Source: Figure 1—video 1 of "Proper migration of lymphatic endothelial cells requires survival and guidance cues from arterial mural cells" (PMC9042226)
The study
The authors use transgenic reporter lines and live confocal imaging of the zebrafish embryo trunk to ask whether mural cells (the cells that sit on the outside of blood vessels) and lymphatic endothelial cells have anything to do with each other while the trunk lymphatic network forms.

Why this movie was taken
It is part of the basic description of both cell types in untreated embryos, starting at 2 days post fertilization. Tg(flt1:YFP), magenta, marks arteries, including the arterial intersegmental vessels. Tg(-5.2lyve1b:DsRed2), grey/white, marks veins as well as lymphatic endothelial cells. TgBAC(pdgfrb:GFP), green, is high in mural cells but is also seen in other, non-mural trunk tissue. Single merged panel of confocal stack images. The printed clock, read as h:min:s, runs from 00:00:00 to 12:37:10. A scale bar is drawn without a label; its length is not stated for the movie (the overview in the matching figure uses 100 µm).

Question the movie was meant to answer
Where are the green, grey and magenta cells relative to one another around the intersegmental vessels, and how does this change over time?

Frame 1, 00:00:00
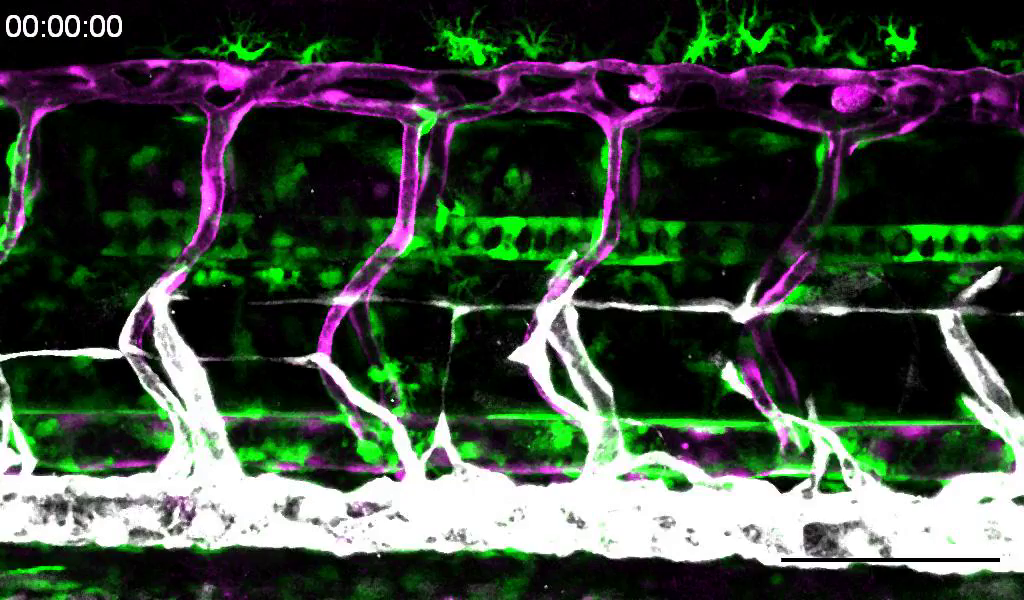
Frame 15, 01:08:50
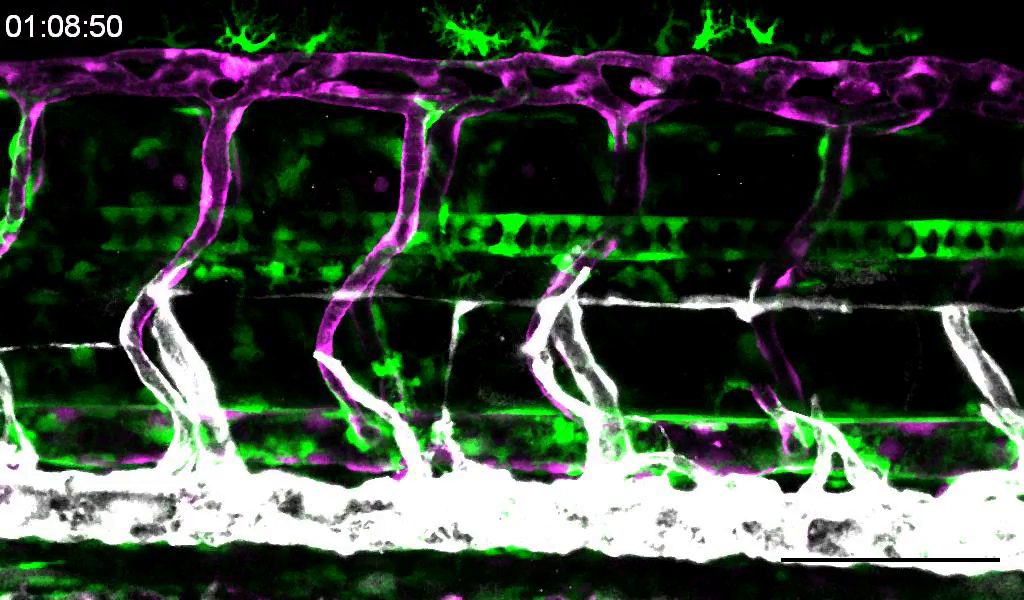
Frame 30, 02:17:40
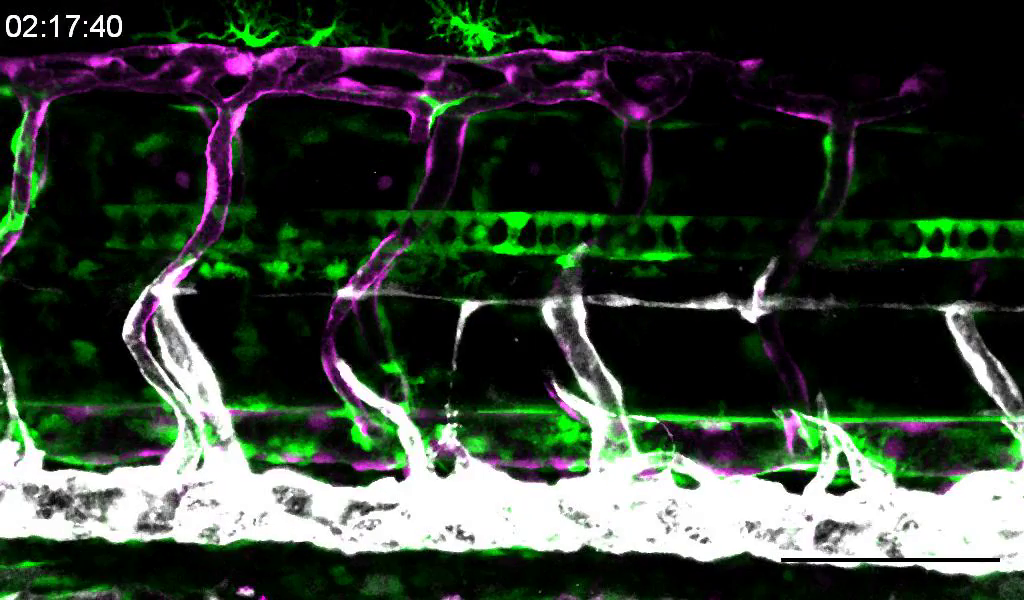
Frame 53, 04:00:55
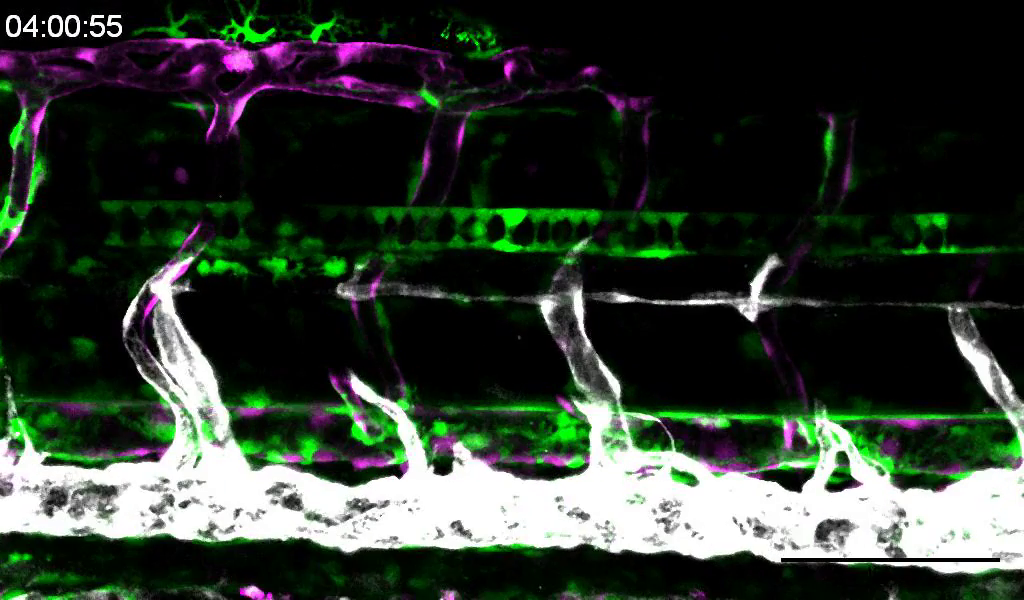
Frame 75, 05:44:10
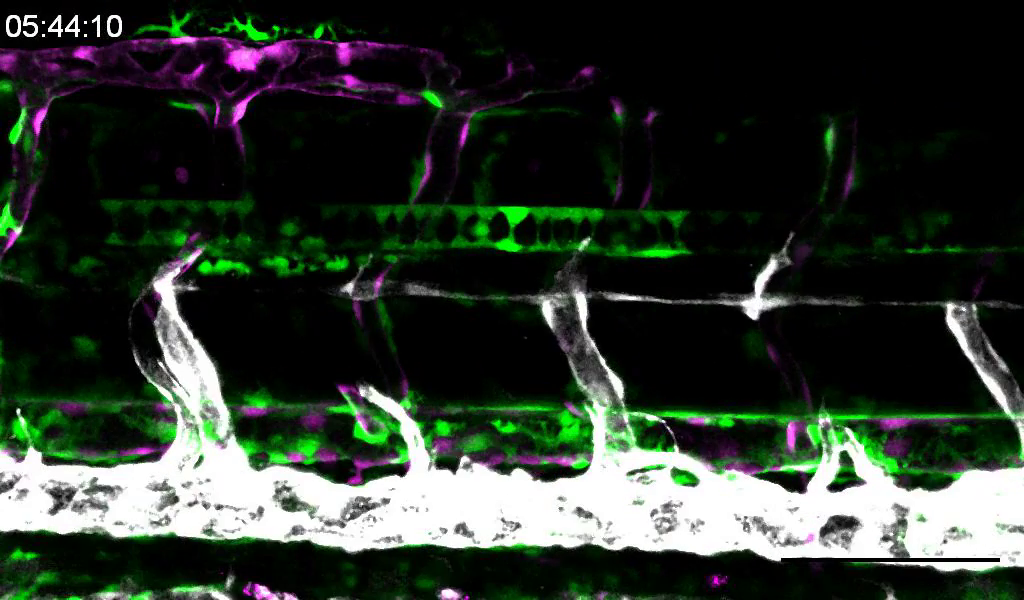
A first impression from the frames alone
Detaching precursor breaks up at the venous end and its remaining part joins the strand. Frames: a smooth pointed venous sprout becomes knobbed by 00:34 to 01:08, separates into DsRed2-positive pieces around 02:17, and the thin tail is gone by 03:26, while the tapered upper end flattens into the strand. Inference: separation may occur by fragmentation of the trailing process rather than clean release, leaving fragments for phagocytes. Death of a basal cell is an equal alternative. The strand at the bridge remains in view, so drift alone explains this poorly.

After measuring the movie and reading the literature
A vein-to-lymphatic bridge breaks into beads
In one untreated zebrafish embryo, a thin bridge between the main vein and the early lymphatic strand turned lumpy at its vein end and broke into beads over about two hours; whether a cell died there or only a cell process broke is untested, and its final disappearance cannot be trusted because the imaged slab drifts.

What cannot be tested comes first. This movie has no nuclear, death or macrophage marker, and its slab drifts, so neither the cause of the breakup nor the fate of the upper cell can be read from it.

Secondary sprouts leave the cardinal vein and seed the myoseptal strand, the source of trunk lymphatics. Here one bridge, joined at both ends at the start, visibly comes apart.

The breakup is real. Each image repeats 7-8 times, so time points are 34 min apart. Across five of them the smooth triangular base becomes knobbed (00:34), clusters (01:08-01:43) and separates into blobs with loss of the lower thread (02:17). Bright components go 1, 4, 2, 7, 8, and a detached 96-pixel group appears where earlier specks measured 1-10 pixels. A roughness ratio stayed flat until 02:17, so the early knobbing rests on the pictures.

The ending is not reliable. From 01:43 to 03:26 the adjacent second intersegmental vessel fades 219, 120, 5, 2, and the near-side vessel at the third position vanished earlier. Wedge and tail vanish in the same steps. So 'the remaining part joins the strand' is not shown. The first reader's dismissal of drift fails for the late phase and is weakened at 02:17; it holds for the earlier change of shape.

Three of the five other movies opened show the vein; two contain a similar breakup. In Fig 1-video 2 one stalled vein sprout, not joined to the strand, crumbles within one time point and is specks by the next, with neighbours in view. In DMSO movie Fig 4-video 10, with labelled nuclei, one bridge knobs, sheds puncta and parts after a nearby nucleus moves away, without a visible condensing nucleus. A second bridge there releases smoothly and its base rounds into a blunt sprout. In all, 2 of 3 bridges beaded and 1 released cleanly; no rate follows from this.

I favour death of a stalled basal sprout cell (about 45%), because the cell-sized base and its legs break up. Fragmentation of a nucleus-free process (about 38%) is nearly as likely, and the only event with labelled nuclei points that way.

The paper does not mention the event; its Fig 1B crops it out. It reports LEC death with MEK inhibition and none by TUNEL in DMSO. Disconnecting sprouts and basal cell death in the trunk and endothelial apoptosis in pruning are published. What is left is a modest new site. The deciding experiment is minute-scale, full-depth imaging with nuclear and caspase reporters from 44 to 56 hpf, counting clean against fragmenting separations.

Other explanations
(1) Fragmentation of a nucleus-free trailing process while the precursor survives (first reader's inference), about 38%. FOR: in Fig 4-video 10 (1 bridge) knobs appear at frame 143, puncta at 150-180, parting from the strand by about 180-188, after a nucleus beside its top moved away along the strand (frames 98-105); neighbouring nuclei persist. In the main movie the wedge brightens as the base breaks (174 to 252). AGAINST: that bridge is thicker and its stump stays on the vein; in the main movie the cell-sized base breaks. Faint nuclear-channel signal in the bridge may be bleed-through, so 'nucleus-free' is inferred.
(2) Clean release and retraction, about 2% here. Seen in 1 of 3 bridges: the right bridge of Fig 4-video 10, similar triangle-plus-thread, leaves the strand at about frames 188-203 and its smooth base rounds into a blunt sprout without fragments.
(3) Drift or clipping only, about 5% for the beading; likely for the late loss of wedge and tail.
(4) Light damage or mounting stress, about 10%: the event starts at the first time points; other vein sprouts and LECs look intact. Not testable without unexposed controls.

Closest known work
Nearest: PMC6737902 (opened): at least 77.5% of future arterial vessels carry transient secondary-sprout connections that later disconnect; in ccbe1 morphants thin membrane connections and cell death at the base of primary ISVs are scored. Same: trunk, disconnection, thin tether, basal death. Differs: artery connections, not the bridge between vein and myoseptal strand.
PMC6031709 (opened): 8 of 55 pruned zebrafish brain vessels involve EC apoptosis with apoptotic bodies cleared by microglia. Same: breakup of an endothelial link. Differs: lumenised brain vessels, nuclear and caspase proof.
PMC8205915 (opened): sprouts detach to reach the myoseptum; some retract in grb2b mutants; no beading in passages read.
PMC6516831 (opened): yap1 mutant vein sprouts retract or loop; no beading in passages read.
PMC7904002 (opened): no relevant hits.
PMC3795766 (abstract only): pruning by rearrangement. Migrasome reviews such as PMC11473597 (abstract only): vesicles on retraction fibres.
Left as new: only that a vein-to-strand bridge can end by beading in untreated or DMSO embryos (2 of 3 bridges seen).

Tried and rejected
Perimeter/area of the base: hardly changes until 02:17, so it does not support early knobbing. Component counts are not monotonic (1, 4, 2, 7, 8), and from 03:26 fall on a shrunken area. 'Joins the strand' rejected as unshown: the wedge fades with the neighbouring vessel. Green bodies beside the wedge and above the base were viewed in separated channels; no engulfment can be assigned, so the phagocyte idea is untested. Dim magenta inside the base is not specific for a nucleus. Frame-to-frame dynamics are impossible because frames repeat 7-8 times. No count of intact bridges over time was made, so no rate is claimed.

